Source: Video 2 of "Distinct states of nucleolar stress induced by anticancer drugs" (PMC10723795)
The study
The authors develop an imaging-based measure of the state of the nucleolus, the nuclear compartment where ribosomes are made, and use it to screen a library of anticancer compounds in human cells.

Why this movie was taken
It is part of the groundwork for that measure, following one nucleolar protein live while RNA polymerase I (Pol I), which transcribes the ribosomal RNA genes (rDNA), is inhibited. The cell is a human hTERT-immortalised RPE1 cell stably expressing eGFP-UBF. UBF is an rDNA-bound transcription factor that marks the fibrillar centre of the nucleolus. The Pol I inhibitor CX-5461 (2.5 µM) is added at time 0. Left panel: eGFP-UBF fluorescence in greyscale. Right panel: the same field, with eGFP-UBF in green over phase contrast. Imaging was by spinning-disk microscope with a 60x phase-contrast objective, at 37°C. The printed clock gives minutes after drug addition, from 0 to 89 min in the usable frames; the frame interval is not stated. Scale bar 10 µm.

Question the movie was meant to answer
Does the distribution, shape or brightness of the UBF signal, or the phase-contrast appearance of the nucleus, change after Pol I inhibitor is added, and if so how and when?

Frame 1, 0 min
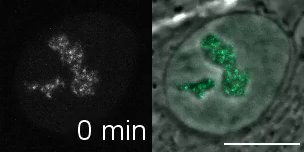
This interphase RPE1 nucleus is running its ribosome factories at what looks like full activity. Human rDNA repeats lie in clusters on five chromosome pairs, and UBF coats the active copies, keeping their chromatin open and helping Pol I to load. From other work, transcription occurs around the fibrillar centre border; the nascent rRNA is processed in the surrounding dense fibrillar component and assembled with ribosomal proteins in the outer granular component. That continuous flow of RNA helps hold the layers in this arrangement.

Here eGFP-UBF resolves into dozens of small foci scattered through two nucleoli, one long and lobed, the other smaller and tapering. Each focus is probably a fibrillar centre with one or a few rDNA units. Only a faint UBF haze fills the nucleoplasm, so most concentrated UBF sits in the nucleoli. These are phase-dark because they are dense in protein and RNA, and their irregular outlines, with foci throughout, fit active nucleoli. The drug has only just been added, so this serves as the baseline.

CX-5461 is reported to stop Pol I at the rDNA promoter, though it also affects topoisomerase II and DNA. The experiment asks whether this dispersed organisation survives without rRNA synthesis, or whether UBF and rDNA regroup.

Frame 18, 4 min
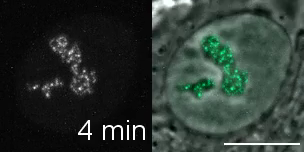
The rDNA is already starting to compact, within minutes of CX-5461 addition. The fine UBF grains sharpen into brighter, better separated foci with darker gaps between them, yet their number hardly changes (about 64 at 0 min, 58 at 4 min), so this looks like condensation within fibrillar centres more than merging. It begins by about 1 min and builds steadily to 4 min in both nucleoli, most clearly in the large lobes, where some foci now line up around dimmer centres.

UBF probably stays on the rDNA: the nucleoplasmic haze does not rise, and in other work CX-5461 leaves UBF binding unchanged (PMC7349920). If Pol I is blocked at the promoter, polymerases already on the roughly 13 kb gene should run off within several minutes. As nascent rRNA thins out, stretched rDNA loops would probably retract. The total displayed UBF signal also rises by about a fifth, so a slight focus change may help to sharpen the foci, but the steady trend makes it an unlikely sole cause.

The phase-dark nucleoli keep their irregular outlines, so the rDNA core is responding before the nucleolar body, which still holds previously made pre-ribosomes.

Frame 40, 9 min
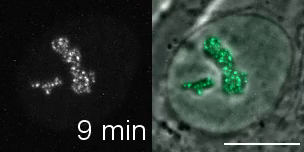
The rDNA keeps condensing, now into rounder, more distinct units, and the nucleolar bodies are already beginning to shrink around it. Between 4 and 8 min the UBF foci change only gradually. By 9 min many are compact, bright dots, clearest in the large nucleolus's lower lobe and in the neck above it, where a diffuse patch has become a short row of separate beads. A small focus change may exaggerate this last step.

Most polymerases already on the genes have probably run off by now. Without nascent rRNA tethering and spreading the rDNA, each fibrillar centre could draw its UBF-coated chromatin inward, and some neighbours could merge. The nucleoplasmic UBF haze does not rise, which favours local regrouping over large-scale release.

The foci remain spread through the nucleoli rather than gathered into caps at their edges. The large nucleolus keeps its lobes, but its upper ones become narrower, and the small one shortens at its tapering end; both phase-dark bodies now cover roughly a sixth less area than at 0 min. The granular component is therefore not simply outlasting the change in the rDNA. It probably loses material as finished pre-ribosomes leave and few new ones arrive.

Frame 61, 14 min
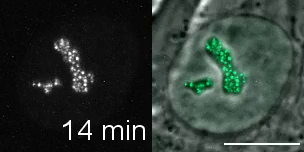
The nucleolar bodies go on contracting together with their rDNA. In the large nucleolus the upper lobes have drawn in almost to the width of the neck, so that half is now a slim, fairly even rod, while the lower lobe stays nearly twice as wide as the neck. The small nucleolus draws in slightly at both ends, which supports the earlier shortening. With no new pre-rRNA entering, the granular component is probably shrinking as finished pre-ribosomes leave, and surface tension can smooth a liquid-like body that active rDNA no longer holds in an irregular shape. A small rotation or focus change could contribute to the slimmer look.

Inside, the UBF foci continue to round up and separate, and they now also become fewer, from about 54 at 9 min to 44 at 14 min, so neighbouring fibrillar centres are probably merging as well as condensing. By 14 min the neck and lower lobe hold discrete beads with clear gaps. The beads still fill the nucleolar interior rather than forming caps, and the nucleoplasmic haze stays low, so UBF probably remains largely on rDNA.

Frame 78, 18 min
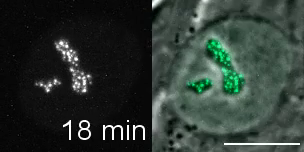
The rDNA is coarsening as well as condensing. UBF foci become fewer, from about 44 at 14 min to 38 at 18 min, with brighter clumps in both arms by 17–18 min, as expected if condensed fibrillar centres are merging. The small nucleolus draws in its tapering end and becomes a stubbier wedge.

A phase-dark strip with little UBF lies along the flank of the large nucleolus's upper arm. It was already present at 0 min and has barely widened, so it is probably granular component that the rDNA never filled, and it does not yet show the segregation known from other Pol I blocks. No caps have formed.

The neck between the arms, narrow from the start, now reads as a distinct waist with only a few small foci. The two rDNA groups on either side may be contracting separately, perhaps around different chromosome clusters; in other work on RPE1 cells, the rDNA array of each chromosome keeps its own territory inside a shared nucleolus (PMC8015717). The nuclear edge blurs by 18 min, so a focus shift may exaggerate the waist and clumping.

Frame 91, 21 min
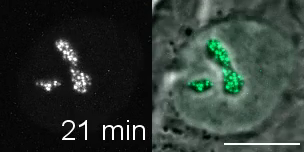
The two rDNA groups in the large nucleolus continue to contract separately. The waist between them still holds only a few small UBF foci, and it persists while the upper nuclear edge sharpens again around 20 min. That makes it less likely that the waist noted at 18 min was a focus effect. The lower group draws in its protruding side and squared end, becoming a rounder cluster of discrete beads. The small nucleolus keeps its wedge shape, with its foci gathering slightly more tightly at the lower point.

The UBF-poor, phase-dark flank of the upper arm also persists and looks a little broader by 20–21 min. It is probably granular component being left outside the retracting rDNA, though true caps are still absent. The nucleoplasmic UBF haze remains low, again favouring regrouping over release.

Overall the change is slower than in the first minutes, as if the run-off of polymerases is over and the rDNA and surrounding material are now slowly relaxing into more compact shapes. The nuclear margin beside the small nucleolus looks indented, but shifting cytoplasm or focus could explain this.

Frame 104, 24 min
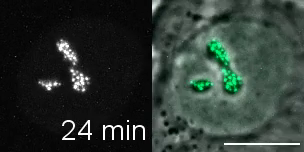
The rDNA keeps contracting slowly, and some of it may now be reaching the nucleolar surface. In the large nucleolus, the two UBF groups pull slightly further apart, leaving an almost UBF-free gap at the waist by 22–24 min. The phase-dark material still bridges this gap, so the rDNA is separating within a nucleolus that has not divided. The small nucleolus shortens from its outer end, and its phase-dark body becomes more oval.

UBF foci at both of its tips, and at the top of the upper arm, now lie at or just beyond the phase-dark edge. This could be an early step toward caps, with condensed rDNA being excluded from the remaining granular component, but most foci are still internal and a small offset between channels could contribute. The UBF-poor flank persists.

The nuclear indentation noted at 21 min smooths out by 23 min as cytoplasmic granules shift, so it was probably not a drug response.

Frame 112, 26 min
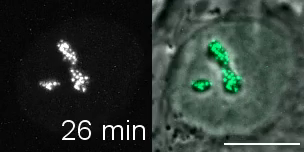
The nucleolus is still slowly tightening, with little new regrouping of rDNA. The small nucleolus changes most: its outer UBF tip draws back toward the body between 24 and 25 min, and the phase-dark material rounds into a smooth oval by 26 min. With rRNA synthesis blocked, shrinking rDNA probably pulls less on the remaining granular component, so surface tension can round it.

That retraction weakens the suggestion at 24 min that tip foci were early caps; at least the outer one looks more like a trailing rDNA strand being reeled in. The inner tip still reaches the edge, so exclusion of rDNA to the surface remains possible.

In the large nucleolus, the phase-dark waist still links two separate UBF groups, and the UBF-poor flank persists. Foci at the lower end look more clumped, perhaps merging, but the beads still fill most of the interior. The nucleoplasmic haze remains low.

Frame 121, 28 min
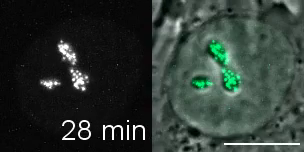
The rDNA keeps its compact, beaded arrangement with little new regrouping. The two UBF groups in the large nucleolus stay separated across the nearly UBF-free waist, and their beads hold roughly the same number and spacing. This fits a slow phase in which condensed fibrillar centres rearrange only gradually once their transcription has stopped. In the small nucleolus the foci draw into a slightly flatter row.

By 28 min the phase-dark body of the small nucleolus shows a UBF-poor strip along one side, while foci at its inner tip lie outside the opposite edge. This could be rDNA separating from remaining granular component. However, UBF is displaced in the same direction in both arms of the large nucleolus, as the phase focus changes and the nuclear edge sharpens, so an offset between channels probably explains much of it. True caps are therefore still not established.

The phase-dark bridge at the waist looks thinner but remains continuous, and the nucleoplasmic haze stays low.

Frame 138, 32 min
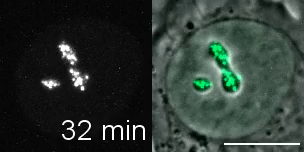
The rDNA is coarsening again after the pause at 28 min. In the large nucleolus's lower arm, the evenly spaced UBF beads give way to fewer, irregular clumps, gradually through 30–31 min and most clearly at 32 min. This leaves more UBF-poor, phase-dark material along the side facing the small nucleolus. The upper arm's foci also draw into a knotted strand. Condensed fibrillar centres are probably sticking together or merging once rRNA synthesis no longer keeps them apart. The nuclear edge sharpens over the same period, however, so a focus change may have removed some beads from view.

The small nucleolus's foci gather into a compact spindle, and its inner tip now lies at or within the phase-dark edge. This supports a channel offset as the main cause of its protrusion at 28 min, and caps remain absent. The phase-dark waist looks thicker again, so its earlier thinning was probably not the start of division. The nucleoplasmic UBF haze stays low.

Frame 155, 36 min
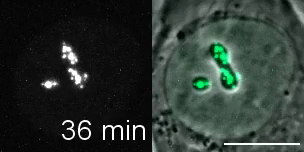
The rDNA is now collapsing into larger masses, most clearly in the small nucleolus. Its spindle of separate UBF foci draws together from about 33 min, and by 36 min most signal sits in one bright central mass with a few small foci at either end. The phase-dark body becomes a slightly shorter oval with a broader UBF-poor rim. Idle fibrillar centres have probably merged or packed too closely to resolve, leaving granular component around them.

The end foci lie near opposite edges, which a channel offset alone would not explain. They may be rDNA still anchored to chromatin outside the nucleolus, or early cap precursors, but the bulk of UBF is central, so this is not yet a capped nucleolus.

In the large nucleolus, the upper arm's knotted strand resolves into a few thicker clumps, and the whole body shortens slightly. This gradual progression supports real coarsening at 32 min rather than focus change alone. The waist remains phase-dark and almost UBF-free, and the nucleoplasmic haze stays low.

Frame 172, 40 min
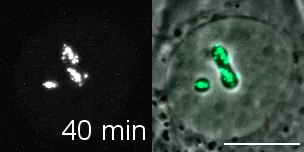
The rDNA is consolidating further, and the nucleolar bodies are shortening with it. In the large nucleolus's lower arm, UBF clumps draw together between 36 and 40 min into one nearly continuous oblique band, leaving a wider UBF-poor, phase-dark margin toward the small nucleolus. The upper arm forms a larger bright mass fringed by small beads, and the whole body becomes slightly shorter. Idle fibrillar centres probably keep sticking or merging, while the remaining granular component relaxes around them.

On the upper arm's UBF-poor flank, a small phase-dark nub without UBF stands out from about 36–38 min, still joined to the body at 40 min. It could be granular material left behind as the arm contracts, or an unrelated body next to it.

The small nucleolus becomes rounder, though still slightly oval. Its end foci are mostly drawn into the central mass, which becomes a short bar rather than splitting into peripheral pieces. This weakens the cap-precursor reading at 36 min, although the bar's tips still reach the edge, perhaps through anchored rDNA.

One UBF focus stays at the lower arm's outer edge throughout, but a channel offset could exaggerate its exposure. The waist remains continuous and the nucleoplasmic haze low.

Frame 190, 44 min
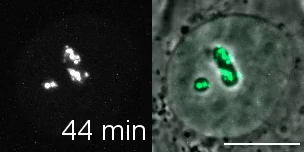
The rDNA is rounding up into a few discrete bodies, so the merging is not simply heading toward one mass. In the small nucleolus, the UBF bar resolves into two beads from about 42 min, and they are rounder and more distinct by 44 min. The bar noted at 40 min was therefore probably two closely packed rDNA groups, perhaps separate clusters, each condensing on its own. A rotation or focus change could help reveal the gap, but the pair persists. Both beads remain largely internal, with only faint UBF at the tips, so caps are still absent.

In the large nucleolus, the upper arm's UBF gathers into fewer, rounder clumps, and the lower band retracts from the far end, leaving more UBF-poor, phase-dark material there and at the waist. The waist itself fills out into a smoother, slightly shorter rod, as if the granular component is relaxing as one body while its two rDNA groups stay apart. The phase-dark nub beside the upper arm parts from it from about 42 min, with a clear brighter gap by 44 min. If it is nucleolar, it is a fragment without rDNA. The lower arm's outer focus persists, and the nucleoplasmic haze remains low.

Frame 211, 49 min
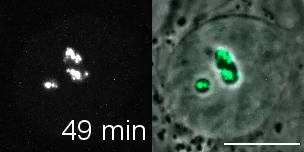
The rDNA keeps condensing, but the two UBF beads in the small nucleolus stay in contact without clearly merging. Their centres remain about 0.7 µm apart from 44 to 48 min while the gap between them fades and reappears, and at 49 min they are barely resolved. By then one bead is clearly larger, with the smaller on the side facing the large nucleolus, so the nearly equal look at 44 min did not last. Two separate rDNA groups that touch, or overlap as the nucleolus turns, would look like this; fusion is possible but not shown. A faint UBF speck stays at the inner edge, perhaps rDNA still anchored there, while the phase-dark body is now close to a circle.

The large nucleolus gets shorter and plumper, as expected if its granular component is relaxing toward a sphere without new pre-rRNA. Its two UBF groups nevertheless keep to opposite ends, each more compact, with a clear UBF-free, phase-dark zone between them. Separate chromosomal anchors could hold them apart. The lower arm's outer focus persists at the edge, but most UBF is still internal and the nucleoplasmic haze stays low.

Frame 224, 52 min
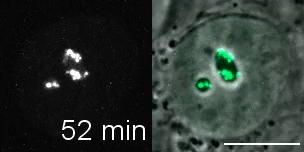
The rDNA is now gathering toward the nucleolar edge as well as condensing. In the large nucleolus, the upper UBF group thins from a thick clump into a string of rounder beads along the flank facing away from the small nucleolus, mostly between 51 and 52 min. The phase-dark body, now a nearly smooth egg, has a wider UBF-poor interior. Condensed rDNA is probably separating from the remaining granular component, a possible step toward caps. However, UBF shifts toward the same side in both nucleoli, so a channel offset may exaggerate its edge position, and the lower group still lies mainly inside as a few round beads.

In the small nucleolus, the two beads begin to draw apart, from about 0.7 to 0.8 µm between centres, with a visible gap by 52 min. They had therefore been touching or overlapping in projection, not fused. Distinct chromosomal anchors could keep them apart. The nucleoplasmic haze stays low.

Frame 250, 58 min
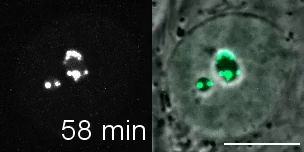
The condensed rDNA is now moving to the nucleolar surface, and the first cap-like arrangement is appearing. In the small nucleolus the two UBF beads move steadily apart from about 54 min, and by 58 min they sit at or near opposite edges with a UBF-poor, phase-dark centre between them. A channel offset cannot push beads in opposite directions, so this strengthens the exclusion reading that was uncertain at 52 min. It also shows that the central gathering at 36–49 min was a transient stage.

In the large nucleolus, the upper beads pack into a continuous arc over the far end, while the body becomes a shorter, rounder egg. Condensed rDNA probably no longer mixes with the remaining granular component and settles at its boundary, where chromosomal anchors could hold it. The lower group still overlaps the phase-dark interior as rounder beads, although these could lie on the surface above or below. The nucleoplasmic haze remains low, so UBF is probably travelling with the rDNA.

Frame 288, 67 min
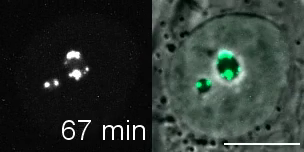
The rDNA is settling into stable, cap-like bodies, and regrouping is now mainly within each group. In the large nucleolus, the beads of the upper arc draw together from about 61 min into a shorter, thicker, two-lobed cap by 67 min. In the lower group, the side bead shrinks and dims from about 62 min and looks more closely joined to the main clump, but it remains as a bump, so any merging is slow and incomplete. Idle rDNA probably coalesces with neighbours from the same cluster, while the two groups stay at opposite ends. In other work on stressed RPE1 nucleoli, the rDNA of one tagged chromosome was found at a single cap (PMC8015717). Tiny foci remain along the flanks, and the body between is a slightly rounder, UBF-poor granular remnant.

In the small nucleolus, the two beads keep their spacing of about 1.3 µm at the edge, so the separation by 58 min was a lasting rearrangement, unlike the earlier pairings. The larger bead may dim slightly, through compaction, UBF loss, bleaching or focus. A phase-dark speck without UBF approaches this nucleolus and touches its outline from about 62 min, leaving a short point there. The nucleoplasmic haze does not rise, so large-scale UBF release remains unlikely.

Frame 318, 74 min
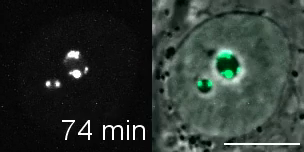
The nucleolar bodies are finishing their relaxation while the cap-like rDNA arrangement holds. In the small nucleolus, the phase-dark point without visible UBF, still present on one side at 67–70 min, is gone by about 72 min, leaving a nearly circular body. A separate speck had moved into that place at about 62 min, and the body was already nearly circular before then, so the point is more likely that speck passing the nucleolus than a last nucleolar tether being released. The two UBF beads keep their spacing as the line between them turns slightly. They become nearly equal in brightness and lie toward one side of the body, so they look like separate surface caps rather than a strictly opposite pair, although a channel offset may exaggerate this.

In the large nucleolus, the lower UBF clump rounds from a knobbly mass into a smooth bead as its far-end nub merges in, as expected if its rDNA is still coalescing locally; the dimmer side bead stays attached. The upper two-lobed cap and the separate flank focus persist. The nucleoplasmic haze stays low, so large-scale UBF release remains unlikely.

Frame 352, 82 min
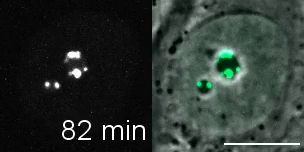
The segregated nucleolus has reached a near-steady state, with only local rounding of rDNA still under way. In the small nucleolus the two UBF beads keep their spacing and their place at the edge of a nearly circular body, supporting the reading of two separate surface caps. In the large nucleolus the flank streak, a bright focus with a smaller satellite, becomes one compact dot by about 78 min and stays that way, probably as a last small rDNA group condenses. The upper two-lobed cap looks flatter and more bar-like by 82 min, while the lower bead keeps its small side bead, so neighbouring contact does not always lead to quick merging.

Small phase-dark specks without UBF appear over the nucleus again from about 77 min. Most are probably cytoplasmic granules passing above or below, since they move and resemble those outside. One differs: the small nucleolus bulges on one side at 79 min, and at 80 min a speck lies just outside that place. A granule crossing the edge would look like this, but so would a piece of nucleolar material coming away, and the frames cannot separate the two. The nucleoplasmic haze stays low, so UBF probably remains with silent rDNA.

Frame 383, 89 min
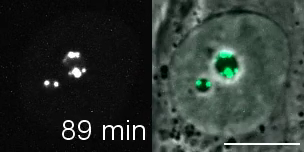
The silenced nucleolus holds its segregated state to the end of the movie, so this looks like a stable arrangement of rDNA and granular remnant. Both phase-dark bodies keep nearly the same area from 82 to 89 min, so their shrinkage has essentially stopped. In the small nucleolus, the two UBF caps keep their spacing and similar brightness. In the large nucleolus, the upper cap resolves again into two unequal lobes, so its bar shape at 82 min was not completed fusion. A faint UBF strand still trails from it. The flank focus lies slightly closer to the lower bead, but they remain separate.

The UBF-free speck beside the small nucleolus persists and moves slowly around it, staying about 1.8 µm from its centre, unlike the passing granules. A cytoplasmic origin is therefore doubtful for this speck; it could be a nuclear body or a nucleolar remnant. The larger dark spot beside the upper cap, separate since about 42–44 min, also remains.

Over 89 min, dispersed UBF foci condensed within minutes, coarsened, then became caps from about 58 min. The nucleus stays intact and its UBF haze falls to about half its starting level, favouring redistribution with rDNA over large-scale release.

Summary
UBF-coated rDNA, active Pol I and nascent rRNA normally sustain a layered, irregular nucleolus. At 0 min, about 60 small UBF foci fill two phase-dark nucleoli. Within 1–4 min of CX-5461 addition the foci become brighter and more separate with little change in number, and by 9–21 min they are compact beads that fall to about 40, probably because polymerases run off and untethered rDNA retracts, then merges. The nucleolar bodies follow early: both cover roughly a sixth less area by 9 min, and about 60% less by the end, levelling off after about 67 min. The large nucleolus develops a nearly UBF-free waist (21–36 min). Beads coarsen again from about 30 min, and the small nucleolus gathers its UBF centrally by 36 min. It is nearly circular by 49 min, while the large one is egg-shaped at 52 min and nearly round at 89 min. From about 58 min UBF occupies a few cap-like bodies at nucleolar edges around a UBF-poor remnant, and this arrangement lasts to 89 min. Condensed rDNA has probably separated from granular component that relaxes like a liquid; in the companion movie of another cell, NPM1 stays concentrated in such remnants.

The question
Yes: the movie clearly shows changes in UBF distribution and shape and in nucleolar phase appearance. Many dispersed foci (0 min) become beads (21 min), clumps (36 min), then a few edge bodies (52–89 min), while irregular phase-dark nucleoli become smaller and rounder. The nucleus stays intact. Local UBF brightness rises. The total displayed nucleolar signal also rises by roughly half up to about 20 min and later falls below its start, but bright spots clip and focus may shift, so total UBF cannot be judged. The nucleoplasmic UBF haze falls to about half, whereas nucleolin under the same drug visibly gains in the nucleoplasm, which argues against large-scale UBF release. The answer on cause is partial: this is one cell, with no untreated control and no rRNA readout, and CX-5461 also affects topoisomerase II and DNA. The CDK inhibitor flavopiridol instead loosens UBF into strings in the companion movie, so condensation is not a general result of drug or imaging. Caps also need confirmation in three dimensions, because the two channels are not always aligned.

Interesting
1. Two UBF groups in the large nucleolus stay apart while its body rounds, and the small nucleolus's beads stay about 0.7 µm apart and in contact until about 50 min, then part to about 1.3 µm. Each group may be rDNA held by a separate chromosome. In RPE1 cells, each cap is reported to derive from a single chromosome's rDNA array while the granular material blends (PMC8015717). The separation is clear; the cause is likely but untested here. Test: chromosome-specific FISH beside rDNA arrays, in fixed cells after live imaging.

2. The small nucleolus rounds well before the large one. Relaxation may scale with size, as in a viscous droplet, or rDNA anchors may hold the large body elongated. The companion CX-5461 movies of nucleolin and NPM1 show the same order, in one cell each. Test: measure shape relaxation across many nucleoli in 3D with a granular marker such as NPM1, and compare other Pol I inhibitors.

3. A UBF-free, phase-dark nub stands out from the upper arm's UBF-poor flank at about 36–38 min, parts from it by 42–44 min and persists to 89 min. It could be granular material left without rDNA, a nuclear body, or an overlying granule; its appearance is clear, its identity is low confidence. Test: z-stacks with NPM1, coilin and membrane markers.

